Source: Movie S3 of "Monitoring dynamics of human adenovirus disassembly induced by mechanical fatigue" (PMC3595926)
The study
The authors scan single virus particles on mica in buffer over and over with an AFM tip, at about 100 pN, well below the force that breaks the shell, and compare mature (wild-type) with immature (ts1, uncleaved precursor proteins) particles.

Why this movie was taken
It follows one ts1 particle, viewed along a 3-fold axis, so a triangular facet with a penton at each corner faces the tip. There is no fluorescence; the signal is surface height. The title card announces 3D-rendered topography. The file ends with a contoured grey map, apparently a time cumulative map: each image is subtracted from the first, and darker grey means material was missing earlier. Scans were 300 × 300 nm, 128 × 128 points, at 20 °C; about 40 images in 118 min for the ts1 particle in the main figure, apparently this one. Video time is not real time, and sections may replay the same data.

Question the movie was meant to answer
Does the surface of an immature particle change under repeated gentle scanning, and if so where, when and in what pattern?

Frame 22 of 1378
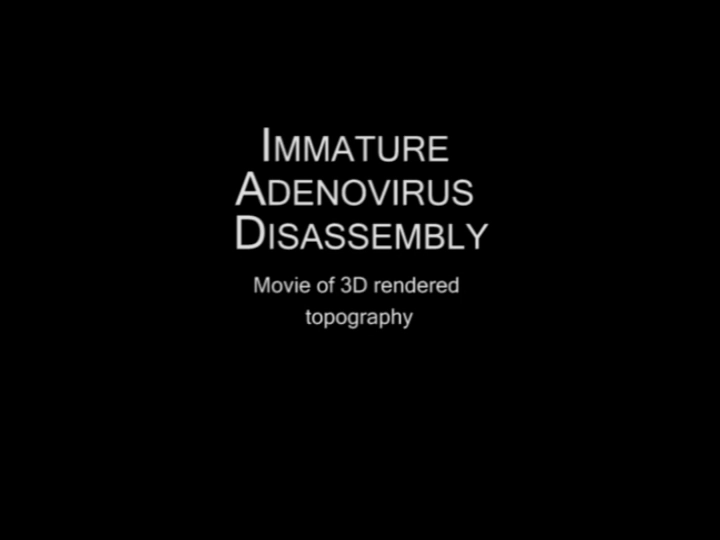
Adenovirus carries its double-stranded DNA genome, condensed with basic core proteins, inside an icosahedral shell about 90 nm across. Each of the 20 facets holds 12 hexon trimers, and each of the 12 vertices holds a penton, a pentameric base bearing a fibre. Minor proteins IIIa, VI and VIII brace the shell from inside, and IX cements hexons outside. In normal maturation the viral protease cuts several precursors in the shell and core, leaving a metastable particle. Other work shows that mature virus sheds pentons early in entry and releases protein VI, which disrupts the endosome. The ts1 mutant fails to package the protease, so its precursors stay uncut; it is more heat-stable and uncoats poorly, remaining trapped in endosomes.

The experiment asks whether many small pushes, each too weak to break the shell, can loosen it through fatigue, and whether vertices or facet hexons yield first. Lost subunits should appear as lowered surface, at about 2.3 nm per pixel and roughly one image every 3 minutes.

No particle is visible yet, so its starting integrity is unknown. The title card's "Immature Adenovirus Disassembly" is the authors' conclusion, with the order and sites of any loss still to be seen.

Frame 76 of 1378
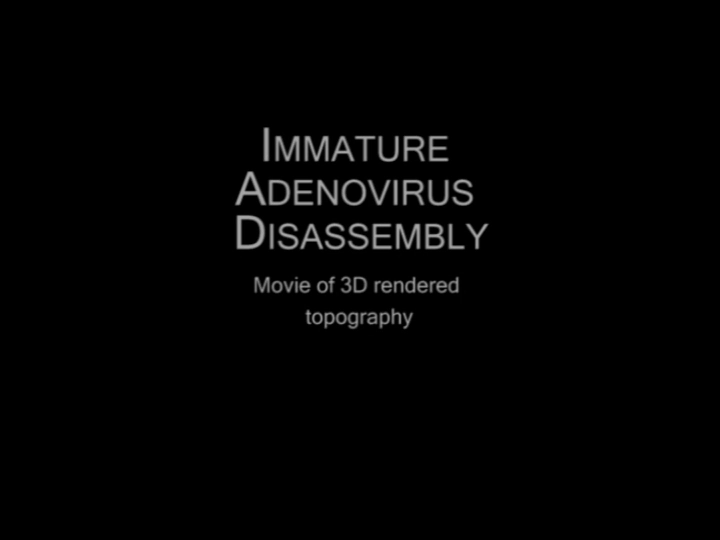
The virus particle has not appeared yet: the title card is only fading out, so this interval says nothing about whether the ts1 shell is intact or changing, and no scanning time can be counted from it.

The first topography will matter most, because every later loss is judged against it. An intact facet should show three pentons at its corners and its hexons between them. A corner already low at the start would mean that a penton was lost before this record began, perhaps during adsorption to the mica or earlier handling, and could not be credited to fatigue from the recorded scans. A real loss should also stay low in later scans, whereas a dip in one image could be tip noise or a loosely held subunit moving under the tip.

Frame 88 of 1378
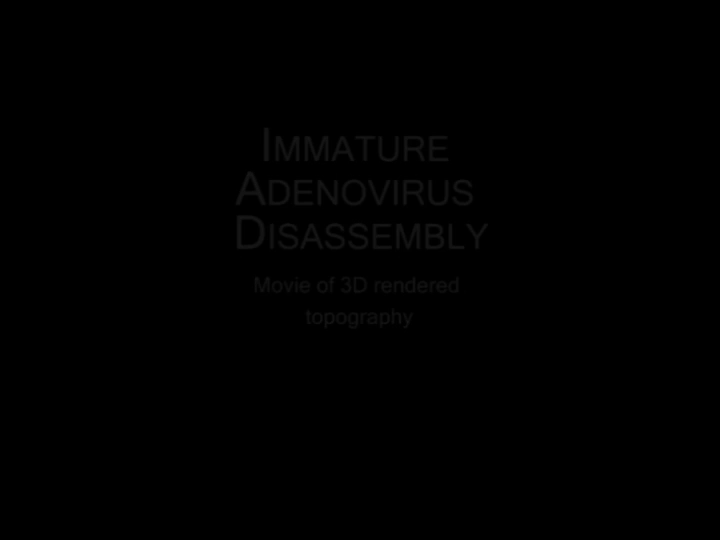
The ts1 particle is still out of view while the title card fades almost to black, so its shell has neither been shown intact nor been seen to change, and the question of which subunits yield first remains open. The baseline topography of the facet and its three pentons has yet to appear.

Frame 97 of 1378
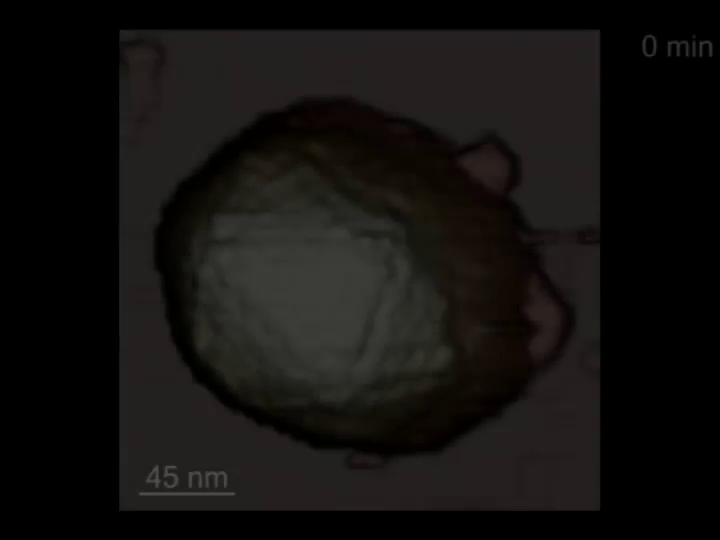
The ts1 particle begins the record as a closed, faceted shell standing on the mica. At 0 min a roughly triangular, fairly smooth plateau faces the tip, with neighbouring facets sloping away, as expected for an icosahedron seen down a 3-fold axis. Its capsid therefore kept its overall shape through adsorption. Its outline spans about 170–180 nm by the scale bar, nearly twice the 95 nm known from vertex to vertex (PMC3386624). Tip width probably broadens the steep sides, but the flat facet also looks about 80–90 nm across where about 50 nm is expected, so the bar itself probably overstates lengths here.

No facet-sized hole or collapsed corner is evident. Narrow grooves follow parts of the facet edge, including near one corner, but this dim fade-in does not resolve individual hexons or pentons, so an early penton loss cannot be excluded.

Low lumps already lie against the particle's base. They could be shed capsid protein, debris from other virions or contaminants; being present at the start, they cannot count as loss during the recorded scans.

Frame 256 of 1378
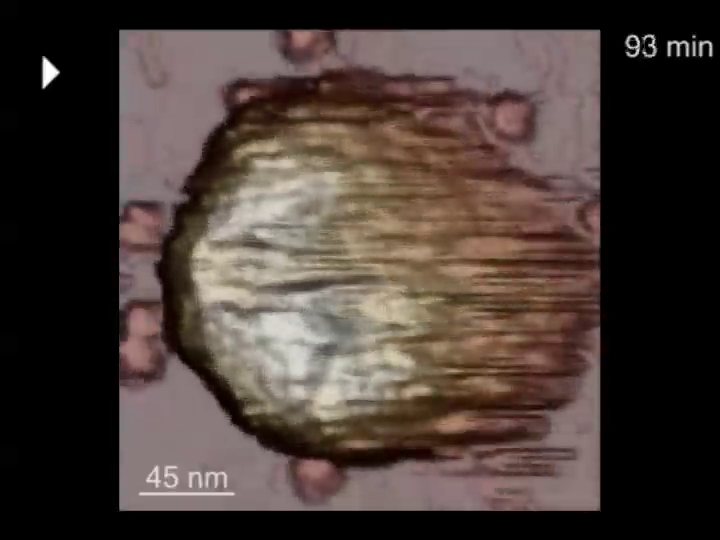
The ts1 shell fails from its vertices inward, fast enough that by 93 min it no longer has an intact facet. One corner is notched at 3 min, a second at 11 min and the third at 20 min; all three gaps persist, as expected if pentons leave one by one. The groove near the first corner at 0 min may mark a weak site, but a similar groove followed a facet edge that still held at 20 min.

Each penton is a single pentamer wedged among five hexons, so it probably has the weakest hold, and losing it leaves those neighbours unsupported on one side. Consistent with this, the shell erodes next to the first gap by 34 min and far into the facet by 59 min. By 76 min a trough splits the facet in two, a step too large for single-hexon loss alone.

By 93 min the remaining high ground is broken and streaky, and one flank has spread across the mica along the scan lines. That suggests loose capsid or core material dragged by the tip, though a fouled tip could add streaks. More lumps on the mica fit released material, but their identity is unknown.

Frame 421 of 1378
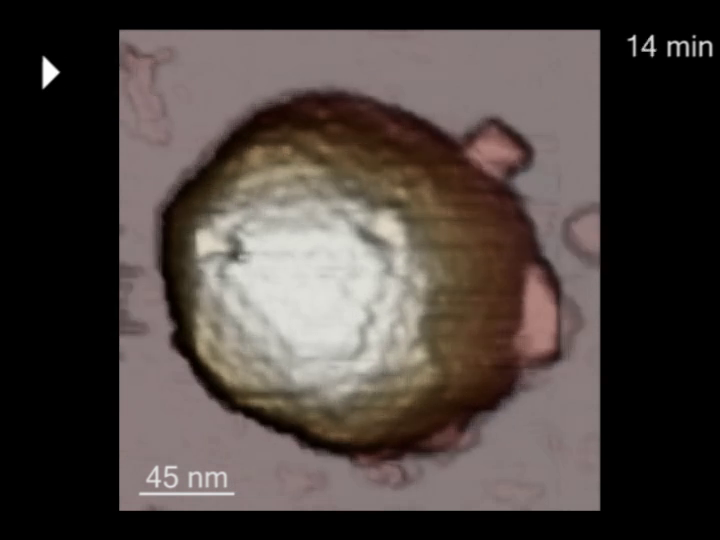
By 109 min the ts1 shell has collapsed further: its remaining high ground shrinks to a patch on one side, and the rest drops to lower, streaked ground that still stands well above the mica. The record then restarts at 0 min on the same particle, so the reassembled facet is a replay, not recovery.

The replay shows the vertices failing in steps. One corner has dropped below the facet by 3 min, where the authors mark a penton release, and a second by 11 min, also marked. Between them, at 6 min and without a mark, a raised knob on the neighbouring slope disappears about where the next vertex outward should lie, probably another vertex loss. The losses persist at 14 min, which argues against a brief tip artefact.

The third corner shows no comparable gap, and the facet between stays largely continuous. Hexons are probably still held by their neighbours, and protein IX cements the nine central ones of each facet (PMC3386624), so losing a penton does not immediately bring the facet down. The staggered losses suggest that each penton loosens separately under repeated pushes, though one particle cannot prove independence.

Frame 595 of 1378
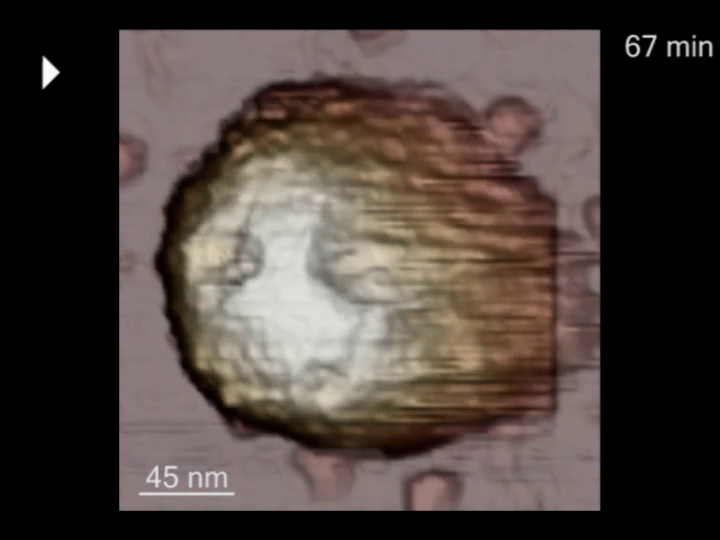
The ts1 shell moves from losing single pentons to losing patches of hexons, and the patches open from corners already vacated. The third corner drops at 20 min, where the authors mark a penton release, and stays low through 48 min.

A groove has lengthened along the facet edge from the first empty corner by 28 min, and by 34 min the authors mark a void there just over half a facet edge long. With a real edge of about 50 nm that is roughly 30 nm, room for about three hexons in a row, although the scale bar reads 40–45 nm. It cuts inward by 48 min. A second void is marked at the second empty corner at 64 min, and by 67 min only a narrow waist of facet survives between the two. The third gap has not widened comparably, so penton loss probably permits cracking without immediately causing it. Hexons beside a gap have fewer neighbours, so each loss likely weakens the next.

The flank below the first void is already streaked by 22–36 min and heavily so by 62 min, probably loosened capsid or core dragged by the tip. A straight edge cuts that flank off in some scans, at 25, 42 and 64 min, and not between them, so it is probably an imaging artefact.

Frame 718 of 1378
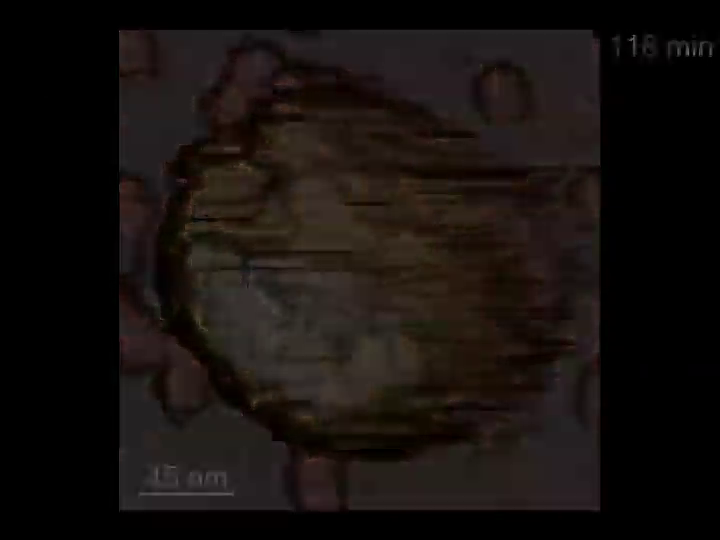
The ts1 facet breaks in two and then collapses unevenly. Between 67 and 76 min the waist of hexons joining the two voids gives way, leaving a trough that the authors mark "Cracking". It is about 30 nm across by the scale bar but probably nearer 20 nm, judged against the spacing of the vacated pentons. That is about two hexons wide, so a connected strip was probably lost or pushed inward once neighbours on both sides had gone. The trough's floor stays well above the mica. It may be sunken shell or the core, which uncut precursors are thought to keep compact in ts1 (PMC3386624).

Both halves survive at 90 min, but by 101 min one is sinking into streaks, and by 115 min only fragments of the other stand high. The nearby shoulder has also dropped, and more lumps surround the base, consistent with shed capsid pieces but unidentified. The flank's straight edge was gone by 70 min, so it was probably an imaging artefact.

At 118 min, before the image fades, the last high patch lies along the facet side between the second and third corners, the side never undercut by either void.

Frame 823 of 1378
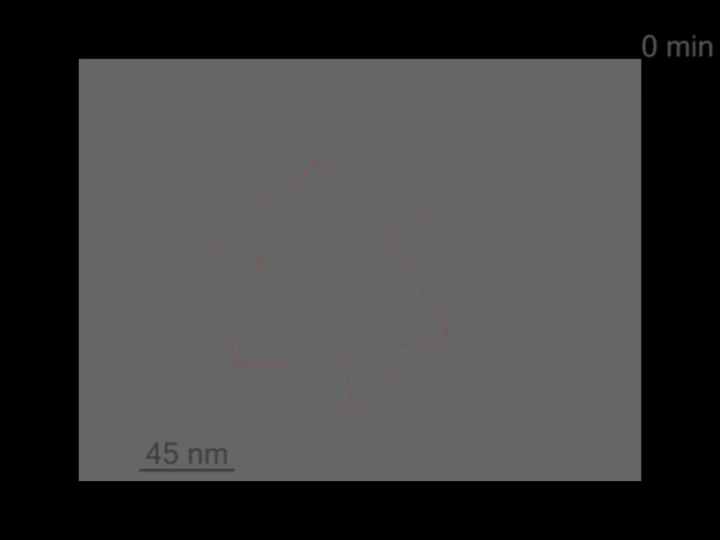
The ts1 particle has not re-formed. The clock is back at 0 min because, after a card announcing time cumulative disruption maps, the same disassembly is now replayed as a map of accumulated loss. The uniform field means zero change from the first scan, by definition. It does not show that the shell was intact, so a penton missing or loosened before that scan would be invisible here.

The drawn icosahedron marks where the capsid's vertices and facet edges should lie, with the central triangle as the facet that faced the tip. It spans about 120 nm by the scale bar, but its size cannot be compared directly with the topography: its central edges read about 62 nm, whereas the vacated pentons there lay about 70–80 nm apart by the same bar, so the two views differ in magnification.

If pentons yield first, the earliest loss should appear at the triangle's corners and then spread inward as hexons go. Sinking shell or drift between scans could also register as loss.

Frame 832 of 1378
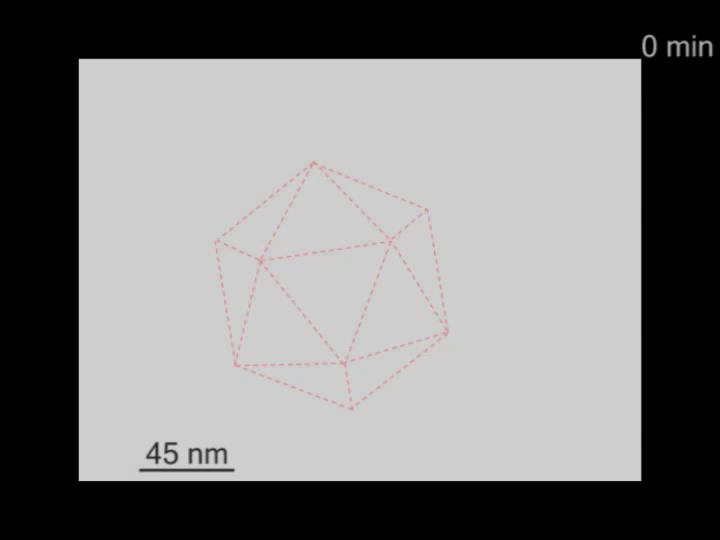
The ts1 particle did not change in this interval. The clock stays at 0 min and the whole field brightens evenly as the map fades in, with no patch of loss inside or outside the facet outline. The brightening is not recovery of capsid material, and the grey is only the blank map partway through its fade, so it carries no loss signal.

The outline, now clear, shows how closely loss can be assigned to subunits. The central facet's edges measure about 62 nm by the scale bar, whereas other structural work puts the capsid at roughly 95 nm from vertex to opposite vertex (PMC3386624), which implies edges near 50 nm. The bar therefore probably overstates lengths here by about a quarter, and by more in the topography, where the vacated pentons lay about 70–80 nm apart. Loss is safer judged against the facet edge: a patch about a fifth of an edge wide fits one penton, and anything much longer must include hexons.

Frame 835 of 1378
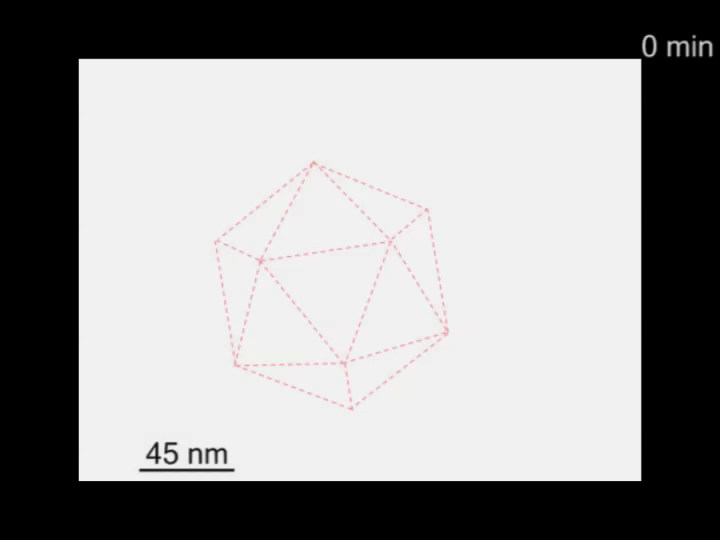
The ts1 particle still shows no loss: the clock stays at 0 min and the map only finishes brightening, equally inside and outside the facet outline, so no penton or hexon has left in this interval. The zero-loss baseline is nearly white, so light grey appearing from here on could mark real, late loss rather than intact shell.

The three corners of the central facet start from the same blank level as the hexons between them. If the height record was read correctly, the darkest patches should eventually lie at those corners, with two vacated before the third, and the strip of hexons joining the later voids should come out lighter because it gave way only after about 67 min.

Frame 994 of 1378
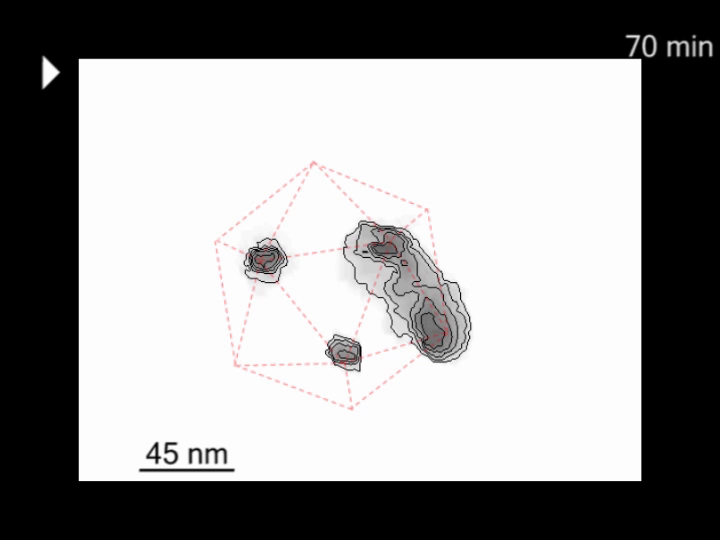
The ts1 capsid loses material from its vertices first, then unzips along the edge joining two of them. Loss appears together at one corner of the central facet and at an outer vertex of the neighbouring facet, faintly at 6 min and contoured by 8 min. A second central corner follows at 14–17 min and the third faintly at 20 min, contoured by 31 min. The three central corners therefore fail in the same order as the marked penton releases at 3, 11 and 20 min, with the map crossing its first contour later because loss must accumulate. The outer vertex is a fourth, unmarked loss, and fits the knob that vanished from the slope at 6 min, which makes a pure drift error less likely.

Two corners keep isolated patches about 15–20 nm wide by the scale bar, as expected for one penton blurred by the tip; their darkening reflects continued absence, not necessarily deepening. At the other pair, the outer gap is about 40 nm long by 36 min, so hexons probably went too. The two gaps merge by 45 min and widen into a band by 70 min.

Most of the central facet still shows no loss, so hexons probably fail where two nearby gaps undercut them.

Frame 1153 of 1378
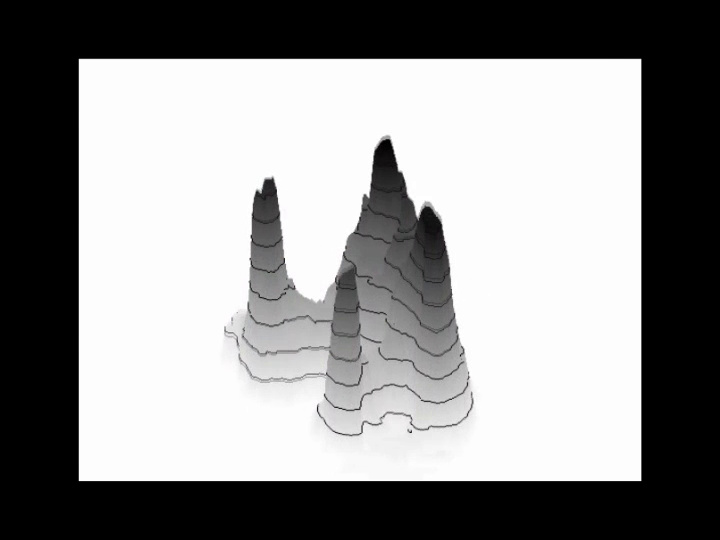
The ts1 shell now cracks between vacated vertices, and the crack runs into the facet itself. Loss spreads outward around the second central corner from about 73 min, and a faint bridge toward the first corner appears at 76–79 min and is contoured by 84 min. The facet's centre starts losing material in the same scans as the middle of that side, so the crack bows through the interior and is not confined to the edge. The last corner's gap connects by about 95 min. Hexons flanked by two gaps probably lose lateral support. This second bridge fits the waist that failed at 67–76 min, registering slightly late in a cumulative map; the earlier merger on the neighbouring facet was a separate event.

The side of the facet between the second and third corners stays blank at 118 min and coincides with the last high patch in the topography, so part of the shell survived the collapse. A late lobe outside the second corner, contoured by 109 min, lies where a shoulder sank in the topography, so it is probably real loss even if its straight border is a scan effect.

The final tilted view plots accumulated loss as height: four peaks mark the vertices emptied earliest, not surviving protein, and low saddles mark the later hexon loss.

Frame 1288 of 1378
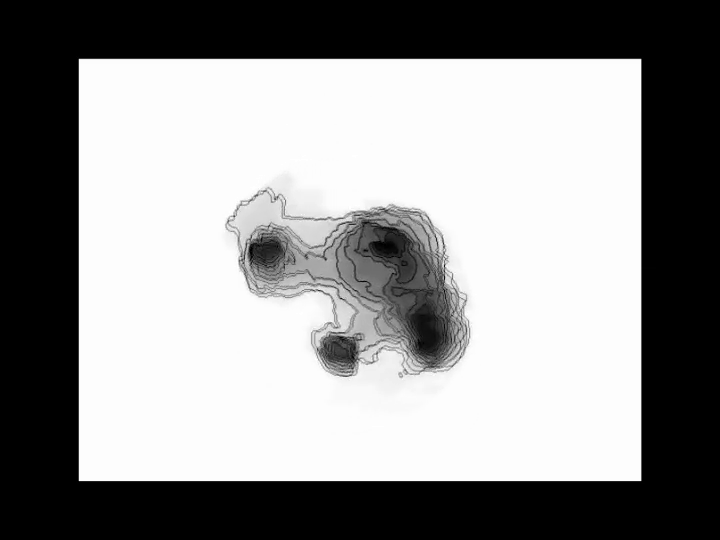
The ts1 particle loses nothing more here: the completed loss map is only being turned, but its slopes show how differently the gaps grew. If height records how long material has been missing, as the earlier maps suggest, the two tallest peaks are the central corner and outer vertex that emptied first. The high ridge between them means that the hexons there followed fairly early. Much lower saddles toward the other two corners fit bridges formed after about 80 min.

Those two corners stand as narrow, steep spires, so most of their missing time was spent as small gaps, although the topography already showed a void opening at the second corner by 64 min. The delay is not simply protein IX holding the rim: other work shows that IX cements the nine central hexons of each facet but not the ring around each penton (PMC3386624). In ts1 extra density, probably uncut IIIa and VIII, links that ring to the facet plate, which may have slowed the spread. The second spire has a broad, low skirt, consistent with late spreading.

From above, loss is uneven around the facet. This supports vertex-first weakening followed by cracking between nearby gaps, but one particle cannot show whether that path is typical.

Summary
The adenovirus shell is a mosaic in which pentons plug 12 vertices and hexon trimers tile the facets, braced by minor proteins. This ts1 particle began as a closed, faceted shell and lost its weakest pieces first under repeated gentle scanning. Gaps marked as penton releases opened at the three corners of the central facet at 3, 11 and 20 min and stayed open; an unmarked outer vertex dropped at 6 min. The loss map confirms that order, with contours lagging by a few scans (8, 17 and 31 min at the corners; 8 min at the outer vertex). Hexons then went in patches: the first corner and the outer vertex were joined by 45 min, and by 76 min a crack between the first two corners split the facet. From about 101 min the high ground sank into streaks, leaving a patch along the one facet side that stays blank in the map, while lumps gathered on the mica. Protein IX cements the nine central hexons of a facet but not the ring around each penton (PMC3386624), so ring hexons probably go next, and each loss weakens its neighbours. The later restart at 0 min was a replay and the map a reanalysis, so neither shows recovery or a second particle.

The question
Yes, the immature particle's surface changes, starting at the vertices within minutes and later spreading between vacated vertices and through the facet. The movie answers where, when and in what pattern clearly for this particle. Frame 97 gives the intact-looking start, 421 and 595 the sequential penton gaps and early voids, 718 the collapse, and 994–1288 the map, with 835 its blank baseline. The companion movies suggest that pentons first is general: a second ts1 particle has marked releases at 8, 31 and 39 min and cracks at 67 min, and three mature particles have their first marked releases at 6–11 min, but the authors label their later loss "crumbling" rather than cracking. Other fatigue work also sees pentons leave first (PMC10081844). It answers only partly otherwise: single pentons are inferred from gap size, lengths by the scale bar look overstated, two ts1 particles cannot give a reliable loss rate, and without an unscanned control fatigue cannot be separated from spontaneous loss.

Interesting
1. One edge of the neighbouring facet unzipped by 45 min, while the second corner widened only by about 64 min and the third stayed nearly penton-sized until about 95 min. Edges should be equivalent, so this could mean a local defect or extra sideways tip force on the slope. The asymmetry is fairly certain, its cause is not. Rotate the scan direction and map many particles.

2. Narrow grooves ran beside the first central corner to fail before any loss was recorded (frame 97). Adsorption may have strained the shell there, seeding the path of failure. Low confidence, since tip shape can also draw grooves and a similar groove followed an edge that held longer. Test whether grooves in first scans predict failure sites across particles.

3. Lumps around the base rose from about 2 to about 12 by 118 min (frame 718). They may be hexon clusters or core fragments that stick to mica, so ts1 may shed pieces larger than single capsomers. Similar lumps gather around the mature particles, so they are not special to ts1. The increase is fairly certain, their identity unknown. Measure their volumes, label with anti-hexon, anti-penton or anti-core antibodies, and scan empty mica as a control.

